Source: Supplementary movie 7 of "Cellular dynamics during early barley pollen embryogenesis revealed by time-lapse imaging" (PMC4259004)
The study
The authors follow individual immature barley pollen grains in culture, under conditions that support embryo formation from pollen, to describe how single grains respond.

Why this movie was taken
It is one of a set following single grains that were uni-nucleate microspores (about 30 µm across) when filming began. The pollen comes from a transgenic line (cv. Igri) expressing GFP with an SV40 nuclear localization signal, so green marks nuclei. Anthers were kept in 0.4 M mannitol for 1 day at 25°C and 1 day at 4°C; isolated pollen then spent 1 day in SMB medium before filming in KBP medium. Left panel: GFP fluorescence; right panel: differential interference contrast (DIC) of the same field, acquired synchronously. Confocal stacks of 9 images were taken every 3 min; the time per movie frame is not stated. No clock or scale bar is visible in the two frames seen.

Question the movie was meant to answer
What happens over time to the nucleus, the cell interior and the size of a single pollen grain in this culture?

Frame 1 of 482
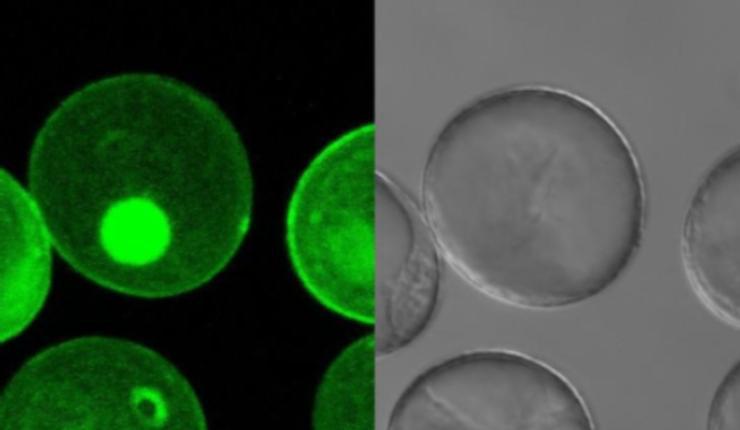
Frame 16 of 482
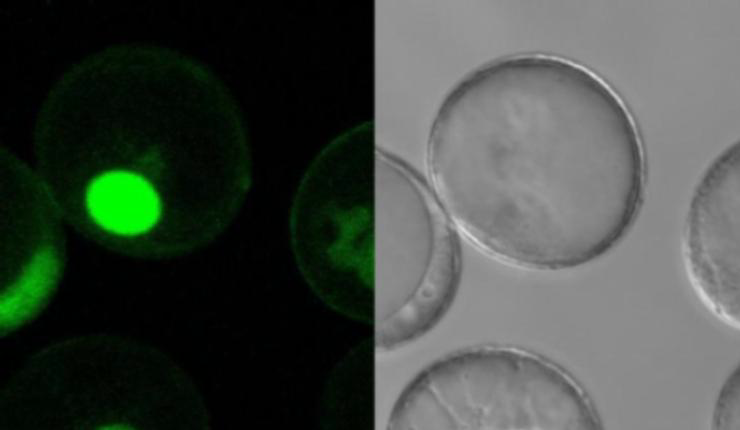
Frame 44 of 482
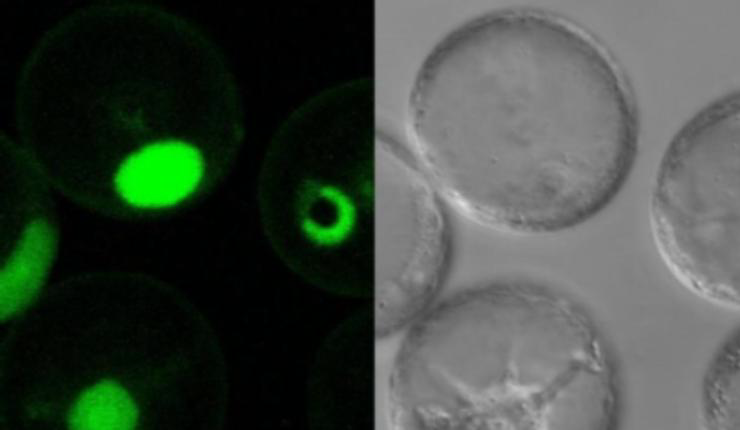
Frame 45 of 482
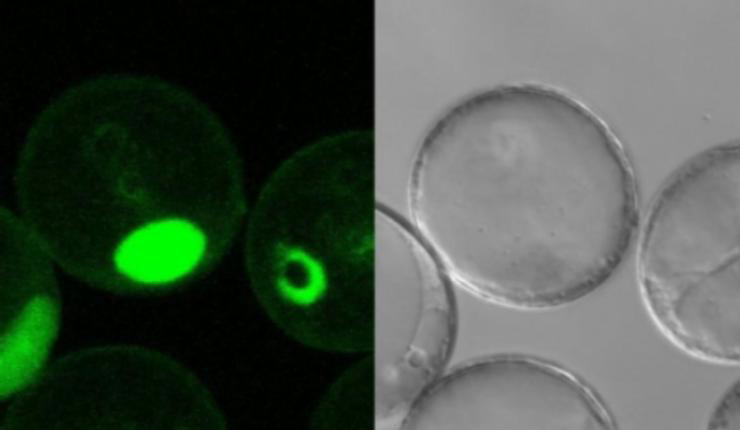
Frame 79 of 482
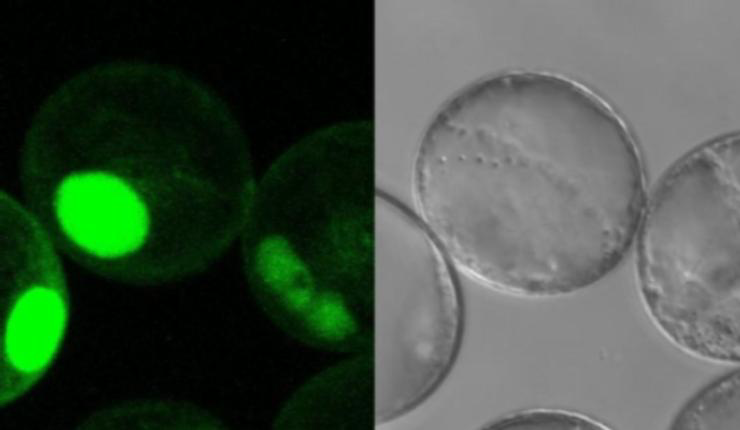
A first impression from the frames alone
The nucleus that fails first grows strongly, as if preparing to divide. Seen: the confined NLS-GFP area of the central nucleus is clearly larger at frames 79-97 than at frame 1. By eye on the close-ups it is roughly half again as large or more, while the grain widens only slightly. It then dims while still closed, and by frame 110 it has released its GFP. Established: nuclei usually enlarge through interphase before mitosis, and the left grain's nuclei also look largest and brightest just before they empty. Inference: this grain may have been advancing through the cell cycle and then failed in mitosis, rather than being quiescent and dying. The earlier notes did not use nuclear growth as evidence. Swelling of a damaged nucleus, flattening against the wall, or blooming of the saturated signal could also enlarge the outline.

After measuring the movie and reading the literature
Failing pollen nucleus grows, then breaks up
In one barley pollen grain the nucleus grew about 1.6 to 1.9 times in outline, spilled its nuclear marker for four frames, and then the marker came back in many small spots, which looks more like a failed division than simple death but was not tested with a chromosome marker.

This rests on 1 of 1 grain, and no chromosome, spindle or DNA-content test can be run on it. The reader's argument, that growth shows preparation for division, is only weakly borne out: of three dividing grains measurable before division, one grew (movie 5, early frames) and two did not (movies 3 and 4). In its favour, 2 of 2 non-dividing nuclei in movie 1 did not grow.

The growth itself is real. The outline rises 1.8-1.9-fold from frame 7 to frames 79-97 at a fixed threshold, or about 1.6-fold with a self-scaling one. Saturation is not the main cause: the strictest outline late is larger than the loosest outline early, and the nucleus is still large when mostly unsaturated. Both visible axes grow, but volume cannot be measured. In the last two frames before release the outline shrinks.

What follows the growth is more telling. At frame 109 the marker leaves the nucleus, stays spread for four frames, and then gathers into about 20-28 spots. Since this marker is held in nuclei by active import, its return suggests that envelopes re-formed; that is inference.

Four of four normal divisions in movies 2-5 also release and regain the marker, over about two to six frames. Movie 5 is the same recording, frame for frame (correlation 0.914), and its central grain is the left neighbour here. On that shared clock the failing grain took four frames against two, so it was slower; spacing in the other movies is unknown. Granular cytoplasm gathers round the nucleus before release in both grains.

I favour an aborted first mitosis, at about 70%. Against it stand the spot count, which exceeds the 14 chromatids of a haploid barley cell, the dimming before release, the fading of most spots by frame 150 and the slower timing. Leakage and rupture, or marker aggregates, remain possible. The later lines across the grain may be walls; this is untested, as is the cause of failure.

The source paper already reports the growth, the blurred signal and the micronuclei, and files the case under failed mitosis I, while also stating that no mitotic activity was observed. Its own picture of this grain could not be opened, only the legend. What is left is a modest reading of the timing. A histone marker with a microtubule marker would decide it: condensed chromosomes and a spindle at release for mitosis, neither for rupture.

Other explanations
1. Non-mitotic swelling, leakage and rupture, with partial re-sealing: about 18%. FOR: dimming before release, late outline shrinkage, fading spots, smaller grain at the end. AGAINST: abrupt release, re-concentration in many bodies, matching cytoplasmic gathering. 2. GFP aggregates, vesicles or autofluorescent bodies instead of micronuclei: about 12%. FOR: count above 14, small size, fading. AGAINST: spots appear only after dispersal, and 4-7 persist at frames 150-200. These are the rivals for the break-up. For the growth alone: gain, saturation or blooming as main cause, below 3%; flattening or rotation only, about 5%; growth as a general culture effect unrelated to division, not excluded. FOR the last: movie 4 divided without net growth (2756 to 2554 px, with a rise to 3340 between), movie 3 nucleus fell from 4234 to 3356 px by frame 63. AGAINST: 2 of 2 non-dividing nuclei in movie 1 did not grow.

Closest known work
PMC4259004 (the source) is the nearest and the only paper opened: same grain, same growth, blurred GFP and micronuclei. What is left as new is the frame-by-frame release and return of GFP set beside normal divisions. The rest were seen only as search openings, not opened: PMC6274067 (mitotic slippage and catastrophe under microtubule poisons, cancer therapy; similar concept, different cells and trigger); PMC7648746 and PMC11843592 (live imaging of Brassica microspore embryogenesis; no micronucleation in the openings); PMC6019037 (autophagy and cell death in barley microspores; no nuclear growth in the opening); PMC9299586 (pollen mitosis I arrest in tomato mutants; different cause). Six searches gave no closer case, which is a limited search.

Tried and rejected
Blooming test by crossing thresholds: rejected as main cause. The first spot count fired on nuclear texture; a stricter one still gives 4-13 false peaks inside the intact nucleus at frames 100-108, so only frames after 109 are used. Total GFP in the grain (1258 to 1015 to 1247 thousand, frames 108, 109, 120) may include the bright neighbour, so it is not used. Movie 5 neighbour: unsaturated area rose from 1752 to 2658 px (frames 10-45), but from frame 64 it is saturated and does not rise (3708 to 3221 px by 127-135); segmentation merges at frames 1-9 and, at threshold 100, about 86-122. Movie 2 tracking switched objects, so size not used. Movie 3 nucleus meets the frame edge after about frame 63. Pre-release size match with the neighbour (107x75 px at frame 106; 99x67 px at 136) is kept only as rough, because the failing nucleus was 99x54 px by frame 108. Frame spacing is not known (stacks every 3 min).

